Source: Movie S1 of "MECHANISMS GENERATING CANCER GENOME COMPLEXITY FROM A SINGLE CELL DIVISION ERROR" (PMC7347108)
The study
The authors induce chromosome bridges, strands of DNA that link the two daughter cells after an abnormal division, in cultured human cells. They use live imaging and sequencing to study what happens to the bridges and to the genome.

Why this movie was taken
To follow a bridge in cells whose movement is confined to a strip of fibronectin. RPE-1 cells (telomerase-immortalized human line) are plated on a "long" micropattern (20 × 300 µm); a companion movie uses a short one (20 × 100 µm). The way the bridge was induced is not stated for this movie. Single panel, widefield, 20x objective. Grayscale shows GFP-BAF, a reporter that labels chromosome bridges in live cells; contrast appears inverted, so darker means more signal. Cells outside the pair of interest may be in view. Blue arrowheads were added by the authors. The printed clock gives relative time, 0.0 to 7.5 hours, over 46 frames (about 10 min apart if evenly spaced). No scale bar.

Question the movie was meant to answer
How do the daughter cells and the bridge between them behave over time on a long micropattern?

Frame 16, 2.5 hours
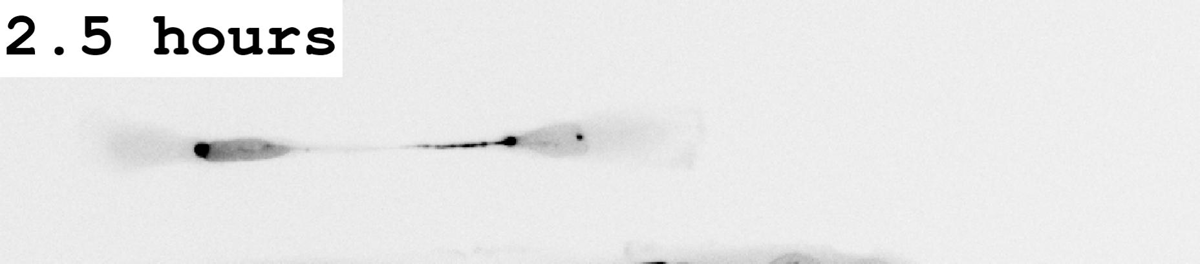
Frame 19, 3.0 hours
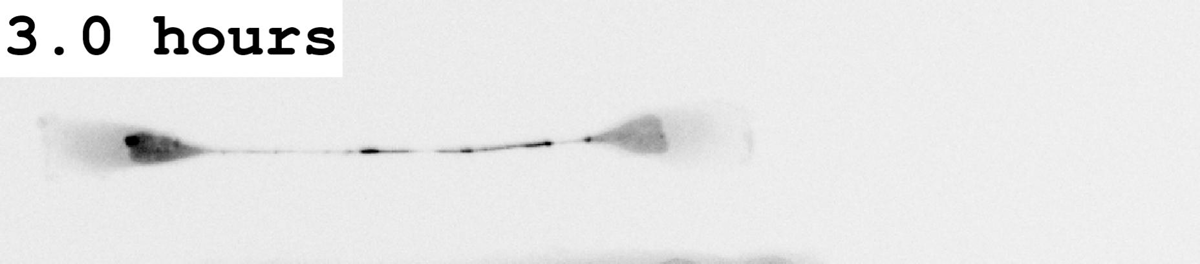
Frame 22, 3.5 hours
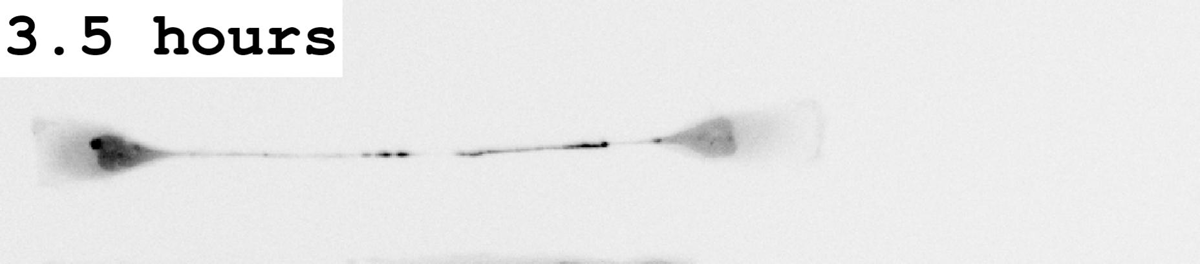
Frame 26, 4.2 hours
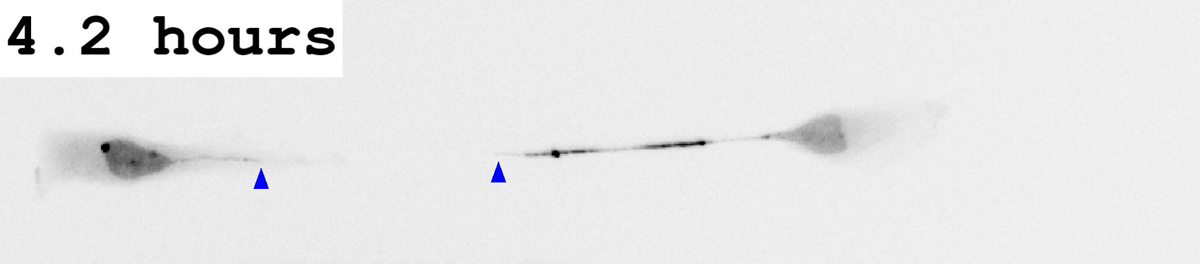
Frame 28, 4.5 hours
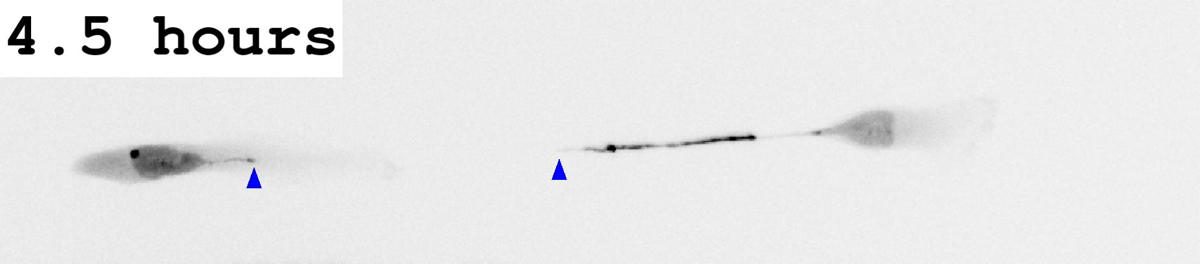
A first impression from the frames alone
BAF coating acts like a time stamp: chromatin pulled out later stays pale. Seen: at 2.5 h the heavy BAF label runs up to a bead at the nuclear base. From about 3.0 h a pale stretch opens between the label and the nucleus, and it stays weakly labelled for more than two hours while the older segment stays strong. Inference: DNA exposed around the 2.2-2.5 h rupture-like episode was coated, whereas chromatin drawn out after resealing was shielded by envelope or met a depleted BAF pool. The bridge would then be a mosaic of old exposed DNA and newer protected DNA. Alternative: the pale stretch is the same DNA stretched thin.

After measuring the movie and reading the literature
Pale bridge stretch thins and darkens with length
In one filmed DNA bridge, the faint stretch beside a nucleus grew fainter as it lengthened and darker as it shortened while its total label changed little, as expected if a fixed amount of labelled material is being stretched, so the movie does not support reading it as chromatin pulled out later.

Limits first: this is one pale stretch in one bridge, with one fluorescent channel. The decisive tests, BAF against DNA, envelope proteins and photoconversion, cannot be run here.

A chromosome bridge joins two daughter cells crawling apart. Around 2.3-2.5 h BAF leaves the right nucleus and coats a bead at its tip and the strand beyond. This looks like a nuclear rupture, but no rupture marker was imaged. From frame 18 to 34, about 2.6 h, a pale stretch separates bead and strand. The first reader proposed that it is chromatin pulled out later.

Its position does not fit simply. Chromatin newly drawn from the nucleus should appear between nucleus and bead; the pale stretch lies beyond the bead.

The main test is density against length. Chromatin emerging with constant poor coating should keep its faint density and gain total label. A fixed amount of label should thin as it lengthens. From 19 to 60 px, density fell from 169 to 44. From 58 to 27 px it rose from 96 to 199. Slopes are near -1, or steeper during opening. Total label was 3,766 at frame 19 and 3,706 at frame 24; during closing it fell from 5,382 to 4,224 although density doubled. Stretching and relaxation therefore account for the changing paleness in this stretch. The bead lost label as the stretch formed, so the stretch may have been drawn from it; that is inferred.

Some measurements point the other way. The opening slopes are steeper than conservation predicts. A 10-15-fold contrast with the strand is unexplained. After the bridge broke, the dark strand gained about 29% more label at nearly constant length while the nucleus lost label, and the pale stretch gained none. The two parts may therefore differ in access to BAF. A small DNA content in the pale part could hide a gain, and clipping limits the strand measurement.

No other movie gives a clear repeat. In S3 the bridge near the nucleus brightens on slackening, but the slope is weak (-0.85 ± 0.42) and density also varies at equal length. The short-pattern movie shows no long pale stretch by eye.

The source paper reports taut and slack segments in 23 of 25 bridges, and Fig. 1B contains this very stretch. Figs S4 and S5 do not address it. What remains is a measurement of a known effect in one bridge. The time-stamp reading is not supported, though a difference in coating under the stretch is not excluded.

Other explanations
1. First reader's reading: chromatin extracted later and left poorly coated (about 15%, including mixed versions). For: sharp edge; contrast lasting about 2.6 h; the strand gained about 29% label in f26-32 while the pale stretch gained none. Against: constant-coating extrusion predicts flat density and growing total label, but from f19 to f24 length grew from 37 to 60 px while total label stayed at 3,766 to 3,706; the stretch lies outside the bead; nuclear label was high (median 61-66) when it opened, so no depleted pool at that time. 
2. New BAF loading at f32-34 mimicking recoil (about 5%). For: nuclear label was falling and the strand had been loading. Against: strand label is flat over those frames (132,788 to 132,900) and total label in the stretch falls (5,382 to 4,224) while density doubles. 
3. Membrane or cytoplasmic tube with little DNA (about 5%): untested, no DNA channel. 
4. Optics, clipping or display (about 5%): clipping affects strand and bead, not the stretch; the relation holds in the middle 9 px.

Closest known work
PMC7347108 (source, opened by passages): same taut-pale beside slack-dark pattern, by eye, in 23 of 25 bridges. Left as new: only a density-length measurement for one stretch next to a nucleus, and its reversal. PMC9617480 (opened by passages): BAF and lamin C gather at nuclear ruptures; no bridges in the passages seen. PMC12528419 (opened by passages): nuclei joined by bridges are under tension, stretched versus loose bridges depend on LINC; no BAF measurement seen. PMC9700735 (abstract only): PICH remodels nucleosomes under force.

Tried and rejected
Extrusion at constant pale coating: rejected for this stretch by density and total label. Re-coating during closing: a first threshold-based budget could not exclude it; the traced budget goes against it. Edge halo: tested with the middle 9 px and lowest 5-px window. S3 as a firm repeat: withdrawn after the path measurement; the earlier ridge trace was unreliable. Strand totals for f18-25 jump between 155 and 311 px in traced length, so only f26-34 are used. A first script failed.

